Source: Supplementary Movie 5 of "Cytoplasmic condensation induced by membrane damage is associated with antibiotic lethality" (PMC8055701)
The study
The authors image individual Escherichia coli cells over long periods in microfluidic chambers to learn how bactericidal antibiotics of different classes affect and kill them, alongside bulk survival assays.

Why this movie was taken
It belongs to the transient-treatment experiments. Log-phase wild-type E. coli MG1655 were treated for about 30 min with ciprofloxacin, a fluoroquinolone that perturbs DNA replication, at 10x the minimum inhibitory concentration (working MIC 0.1 µg/mL). The drug was then washed out with drug-free LB medium. The movie shows the population after treatment and washout; the exact moment of clock zero relative to the start of washout is not stated. Single panel, phase contrast, no fluorescent marker: intact cells look dark on a grey background. Growth was in a microfluidic chip. Printed clock is hours:minutes:seconds, from 00:00:00 to 02:17:00, 138 frames, about 1 min apart. Scale bar 10 µm.

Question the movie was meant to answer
After a short ciprofloxacin exposure is removed, what happens to the length, division and appearance of individual cells, and do all cells behave alike?

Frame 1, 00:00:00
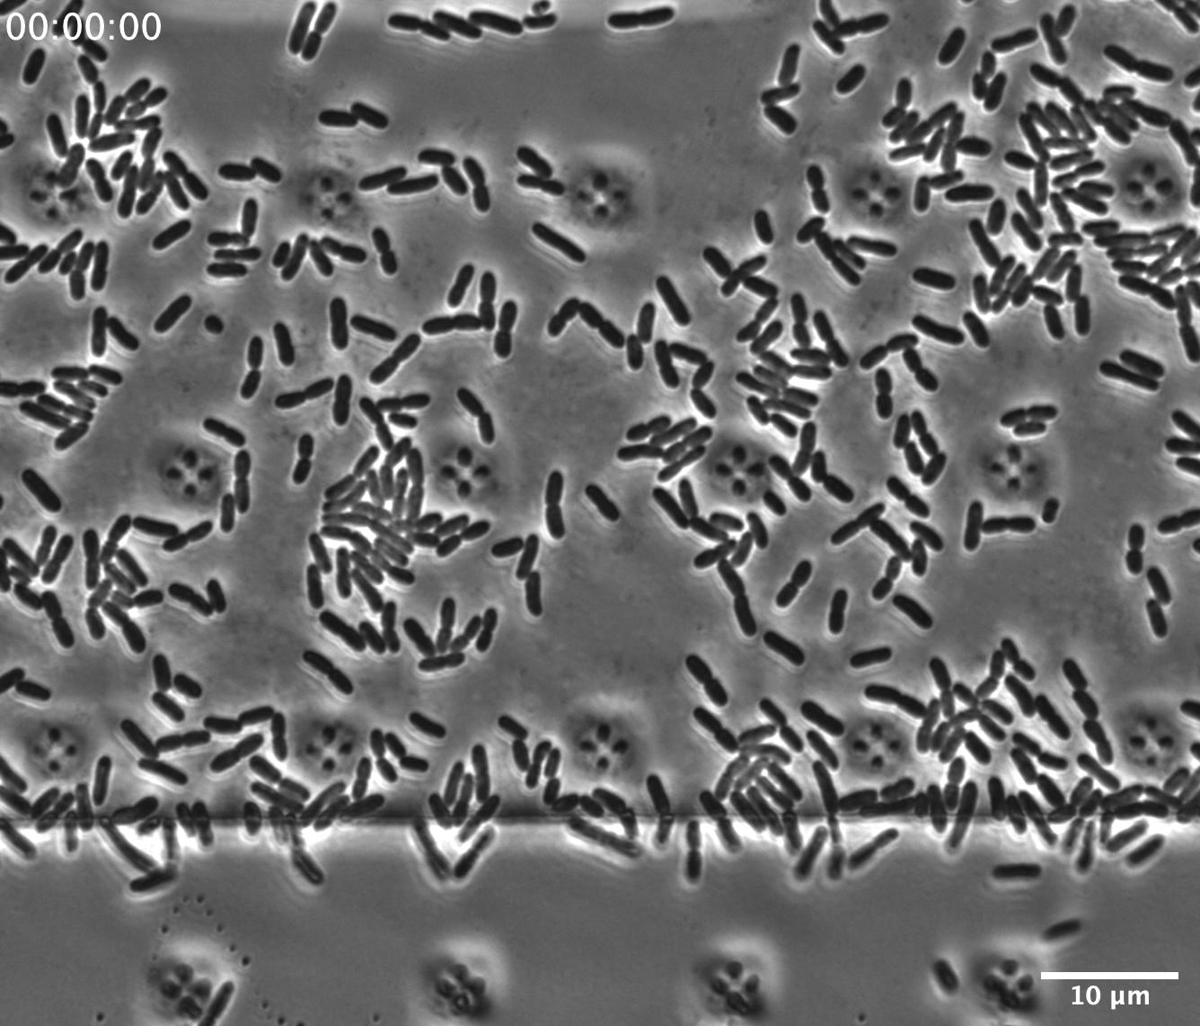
Each rod here is an *E. coli* cell that, in rich medium, normally elongates by inserting new wall along its sides, copies and separates its chromosome, then divides when an FtsZ ring constricts midcell. Ciprofloxacin attacks the middle of that cycle: it traps gyrase and topoisomerase IV on cleaved DNA, stalling replication forks and producing double-strand breaks. In other work, RecA bound to the damaged DNA triggers LexA self-cleavage and the SOS response, whose product SulA blocks FtsZ assembly, so cells keep growing without dividing. Washout lets the trapped enzymes release, but broken chromosomes must still be repaired. The movie therefore asks whether each cell resumes division, filaments or dies.

At this moment the population still has the form of a log-phase culture. Most cells are short, about 2 to 4 µm, and many are pinched at the middle or lie end to end as recent sisters, so they had reached late division before any block took full hold. Nearly all are phase-dark, meaning their envelopes hold dense cytoplasm; no widespread lysis is visible. Intact outlines say nothing about the DNA, though, so damage may already be present but hidden. The repeated dotted rosettes are probably chip supports, not cells.

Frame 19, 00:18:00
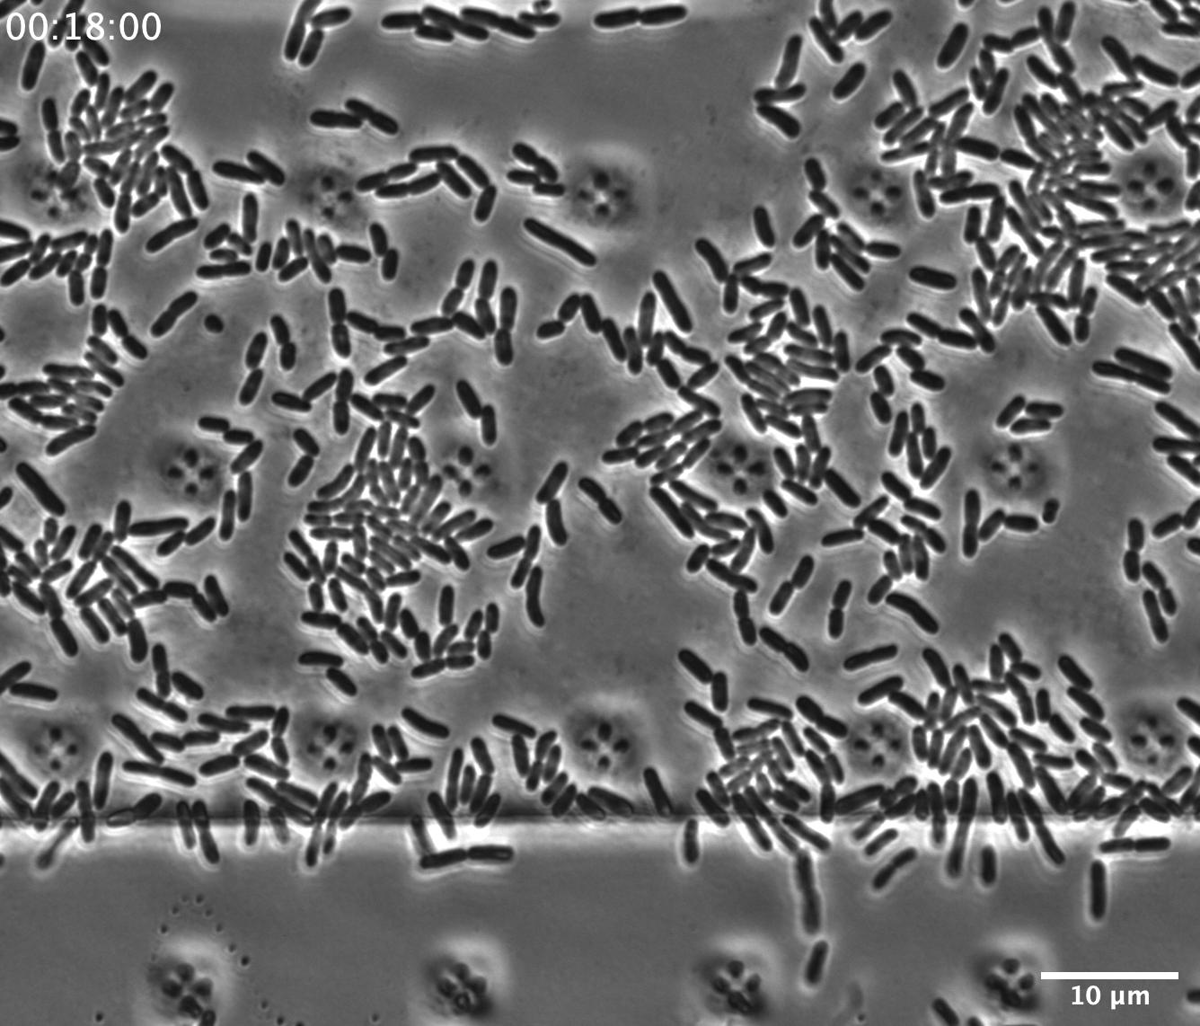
The cells keep building wall and dividing, so the ciprofloxacin exposure has not yet stopped growth or cytokinesis across the population. Many rods pinched at the start have split into two sisters that kink or slide past each other, and the microcolonies have become more crowded. Many of these cells probably already had a mature division ring, which could finish constricting before SulA sequestered enough FtsZ. Other rods that were smooth at the start, including one next to the small round cell, have since begun to pinch near midcell, so some cells can still start constriction. Neither step shows that their chromosomes are sound.

The cells are beginning to differ. One isolated rod in the upper chamber lengthens from about 4.5 to 6 µm without splitting, an early hint of a division block, although it could still be a late divider. A short rod at upper right gains only about a tenth of its length, and a nearly round cell about 1.5 µm across does not grow at all, so it may be arrested, already inactive or a cell without a chromosome. Cells inside packed clusters look paler, but this mostly reflects phase halos from neighbours; no clear lysis is visible. Cells beyond the chamber edge shift or vanish, probably carried by medium flow.

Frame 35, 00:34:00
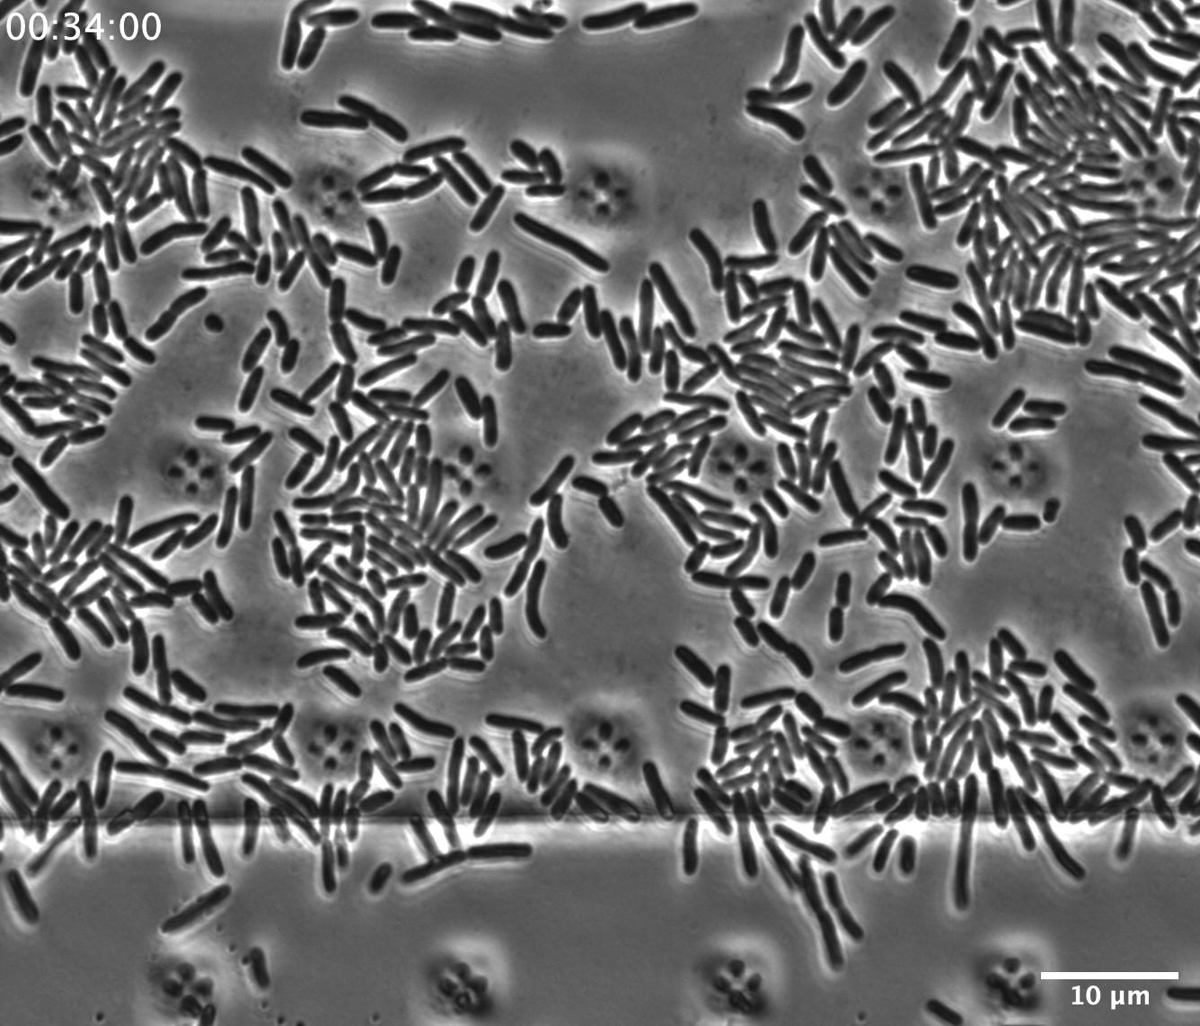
Growth and division are now coming apart: many cells keep adding side wall and cytoplasm, but far fewer complete a septum than in the first interval. The isolated rod in the upper chamber lengthens from about 6 to nearly 8 µm with no clear constriction, which makes a late divider less likely and a division block more likely. Its proportional growth has not slowed: it still doubles in roughly 40 to 45 minutes, so the block acts on division and not yet on growth. Neighbouring rods and many cells in the packed colonies are also longer, so the colonies expand mainly by elongation. The rod beside the round cell now passes 5 µm, yet its midcell pinch stays open, as if constriction began and then stalled. This fits SulA restraining FtsZ during an SOS response, although unsegregated DNA could also block septation through nucleoid occlusion; phase contrast cannot separate the two.

The block is not uniform. At least one pinched pair near the chamber centre separates into kinked sisters, probably finishing a septum already under way. Growth also varies: the short rod at upper right lengthens about half as fast as the isolated rod, while the round cell does not grow. No clear lysis is visible, so washout has not produced rapid envelope failure, whatever the state of the chromosomes.

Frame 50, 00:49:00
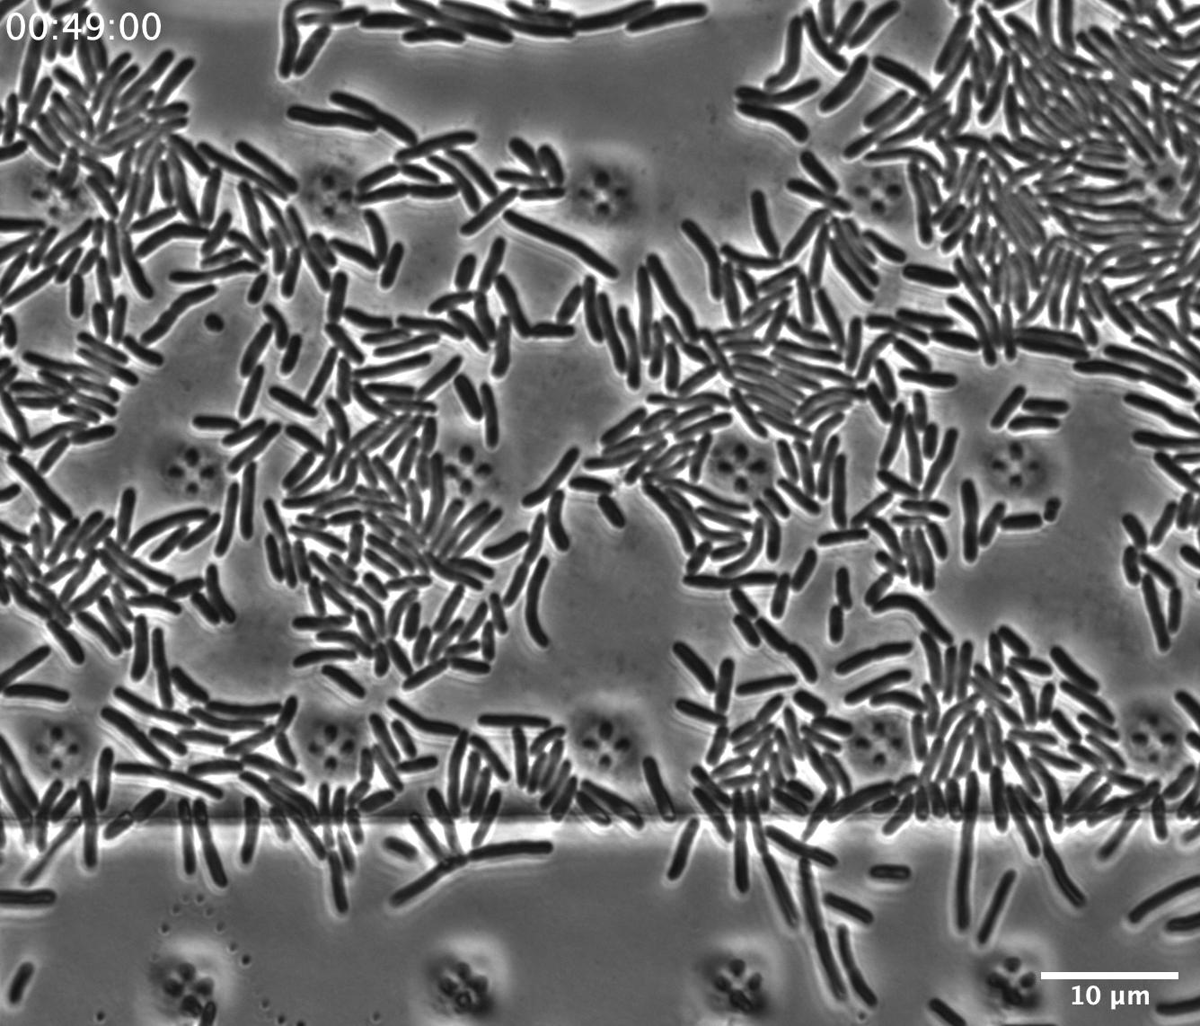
Elongation without division is now the main mode of growth: cells extend their side walls but almost none finishes a septum. The isolated upper rod goes from nearly 8 to about 9.4 µm with no constriction, and its neighbours also lengthen. The rod beside the round cell approaches 7 µm with its midcell pinch still incomplete. The packed colony at upper right spreads because its cells elongate and push one another outward. Delaying septation probably gives RecA and RecBCD time to mend breaks before a septum could cut across unsegregated DNA.

The isolated rod now gains proportionally less: about a fifth of its length in this interval, against more than a quarter in the one before. Broken or under-replicated DNA may be starting to limit gene expression, though one cell is weak evidence.

The slower cells are not simply inert. Below the right-hand support, a rod that had grown from under 4 to 5.6 µm now adds only about 0.3 µm, and the two sisters beside it, separated earlier from a pinched cell, add 0.1 to 0.4 µm. Those cells grew and divided first and are now slowing, while colonies nearby expand. Poor bulk medium supply is therefore unlikely, but viability remains unknown. The round cell still does not grow. No clear lysis is visible.

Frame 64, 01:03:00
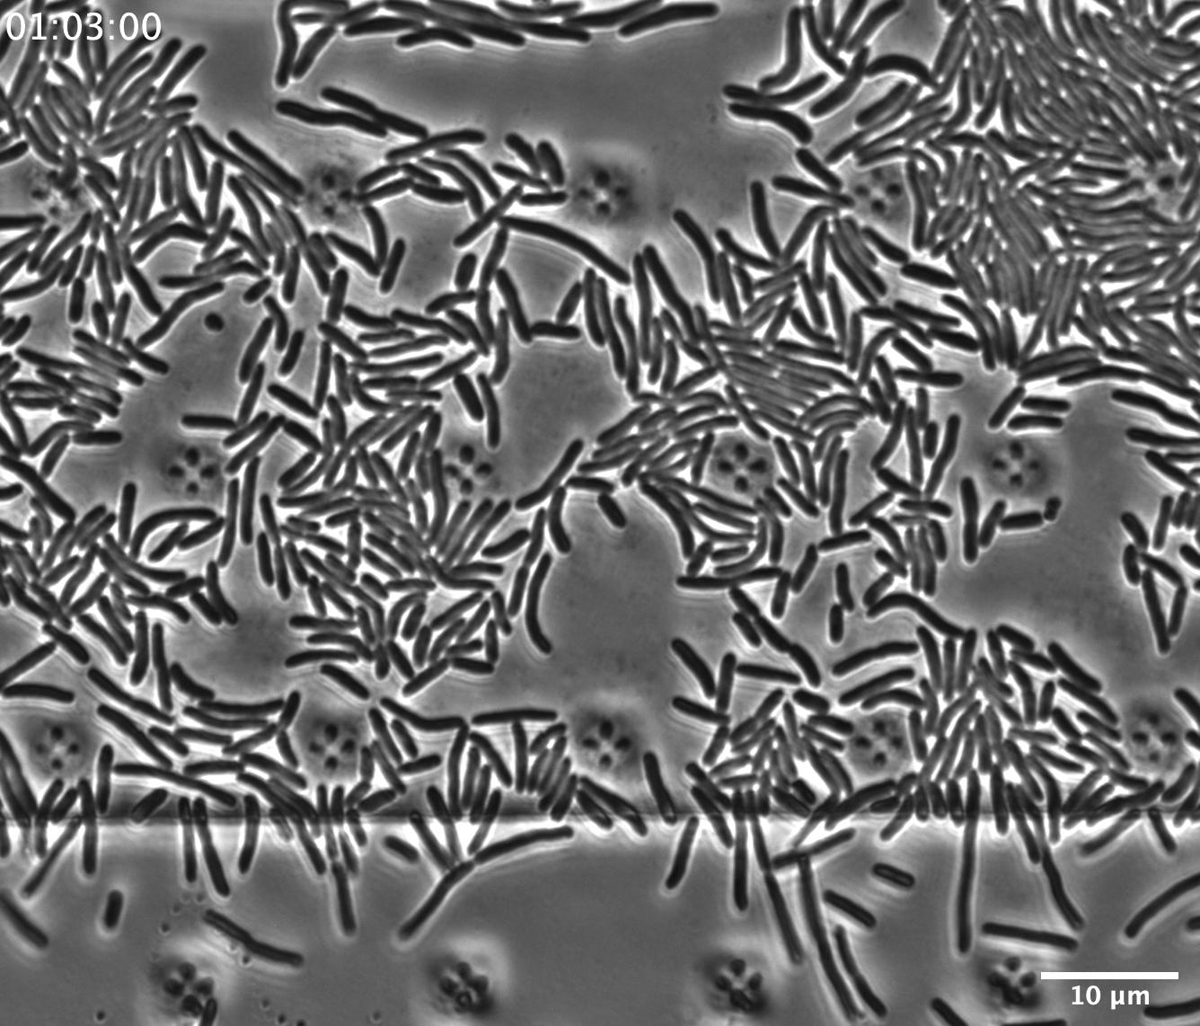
The cells remain in the filamenting state: over an hour into the movie, most still add side wall, but I see no clear completed septum among the cells that can be followed. The rod beside the round cell shows the block directly: its midcell pinch, open for over half an hour, smooths out as the cell passes 7 µm. The division machinery probably came apart there and side-wall growth reshaped the waist, so some cells abandon a constriction rather than merely pausing it.

The isolated upper rod reaches about 10.5 µm, still unconstricted, and bows slightly, probably because its growing ends press on neighbours. Its rate rose from about 0.08 to 0.11 µm per minute in the first half hour, as expected when biosynthetic capacity grows with the cell, but has since levelled off and slipped below 0.1 although the cell has more than doubled. In other work, cells that cannot replicate DNA drift toward linear growth because gene templates become limiting (PMC11666246). That fits here, but remains a guess from one cell.

The dense upper-right colony pushes its margin down to the rods at the right-hand support. Those rods elongate only a few per cent, and the round cell not at all, beside faster neighbours. No clear lysis is visible, although intact outlines do not establish viability.

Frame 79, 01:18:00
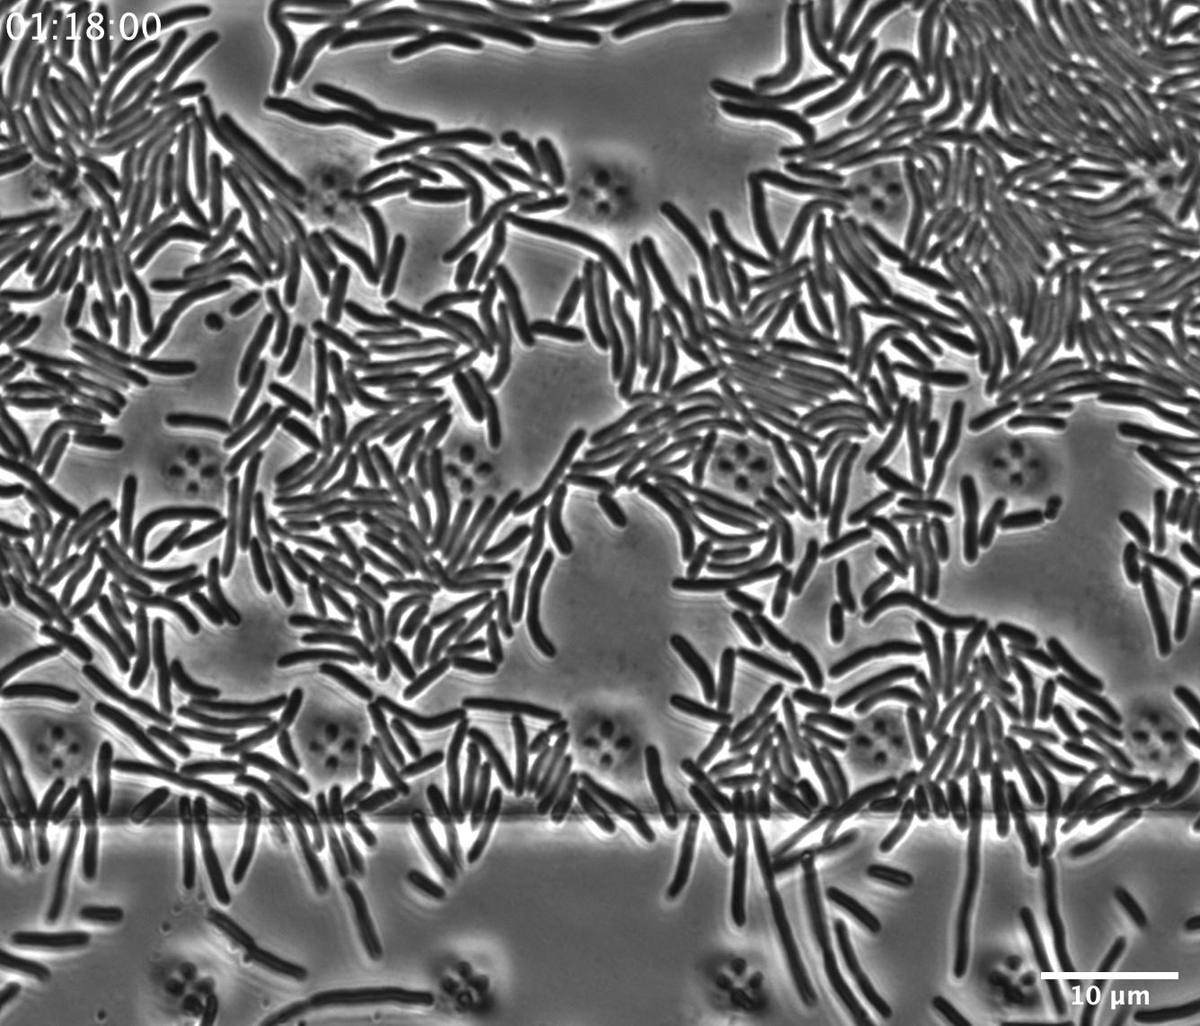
The growing cells continue to filament, but one cell now builds a septum in an unusual place. A short rod of about 3.4 µm beside the upper central support narrows close to its free pole, and by 01:18 a nearly round bud about 1.2 µm long has tilted out of line with it. Septation can therefore still proceed at a pole while longer cells stay smooth at midcell. A pole usually lacks nucleoid, so unsegregated DNA probably blocks midcell rings more than polar ones; a complete SulA block would be expected to stop both. In other work, *E. coli* filaments under ciprofloxacin bud mainly at their tips (PMC9839882). Phase contrast cannot show whether this bud carries DNA.

Elsewhere, two rods lying side by side near the top of the chamber each lengthen by about 1 µm, to around 9 µm, without dividing, so side-wall synthesis and turgor remain active. In the channel, flow carries a filament or linked chain over 12 µm long. The isolated upper rod remains undivided, but its lower end is pressed among neighbours.

In the dense upper-right colony, elongation pushes cells outward and turns a short rod at its lower margin, so that rod's movement is not evidence of its own growth. The rods below the right-hand support lengthen little. No clear lysis is visible, which leaves survival unresolved.

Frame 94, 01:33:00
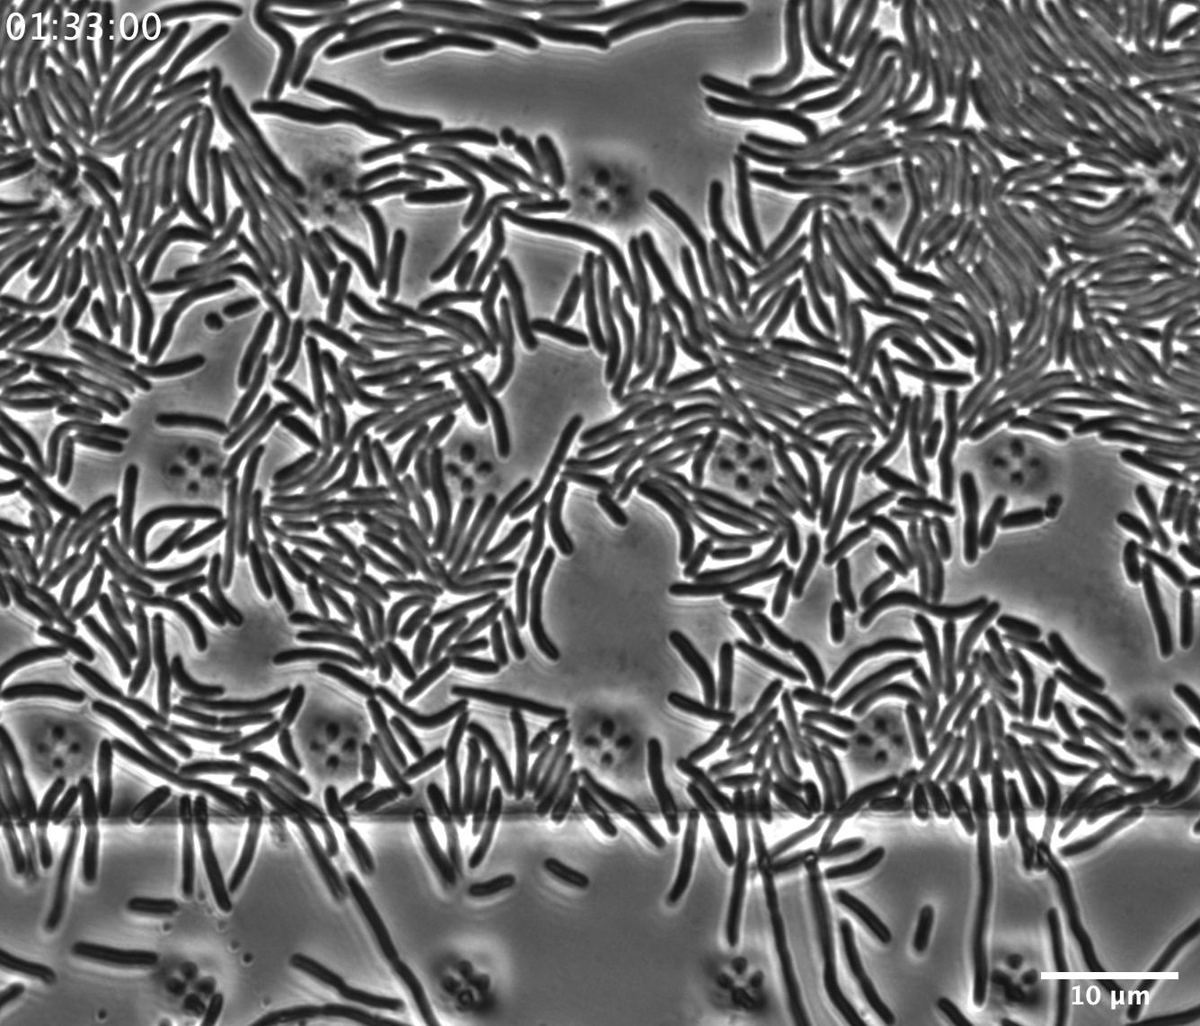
The population still elongates far more than it divides. In the dense upper-right colony, unpinched rods keep lengthening, swing their neighbours into alignment and push the lower margin further around the right-hand support. One filament anchored at the chamber edge reaches about 2 µm further into the channel, although flow may have pulled it along. Wall synthesis therefore continues while midcell septation stays blocked. The polar bud beside the upper central support is the exception: it has rounded up and a bright gap now marks its junction with the parent rod, so its septum is probably closing.

Growth rate varies in degree, and these cells do not fall into two clean classes. Rods on the open central gap, where space is available, still gain about a tenth of their length in this interval. A pair of short rods at its edge gains almost nothing, and the rods below the right-hand support gain only a little. Slow and growing cells share the gap and the channel edge, so limited medium supply is a weak explanation. Differences in chromosome damage or replication state at exposure are likelier, but remain a guess. I see no clear lysis inside the chamber, so slow cells could be dormant, repairing or already unable to recover.

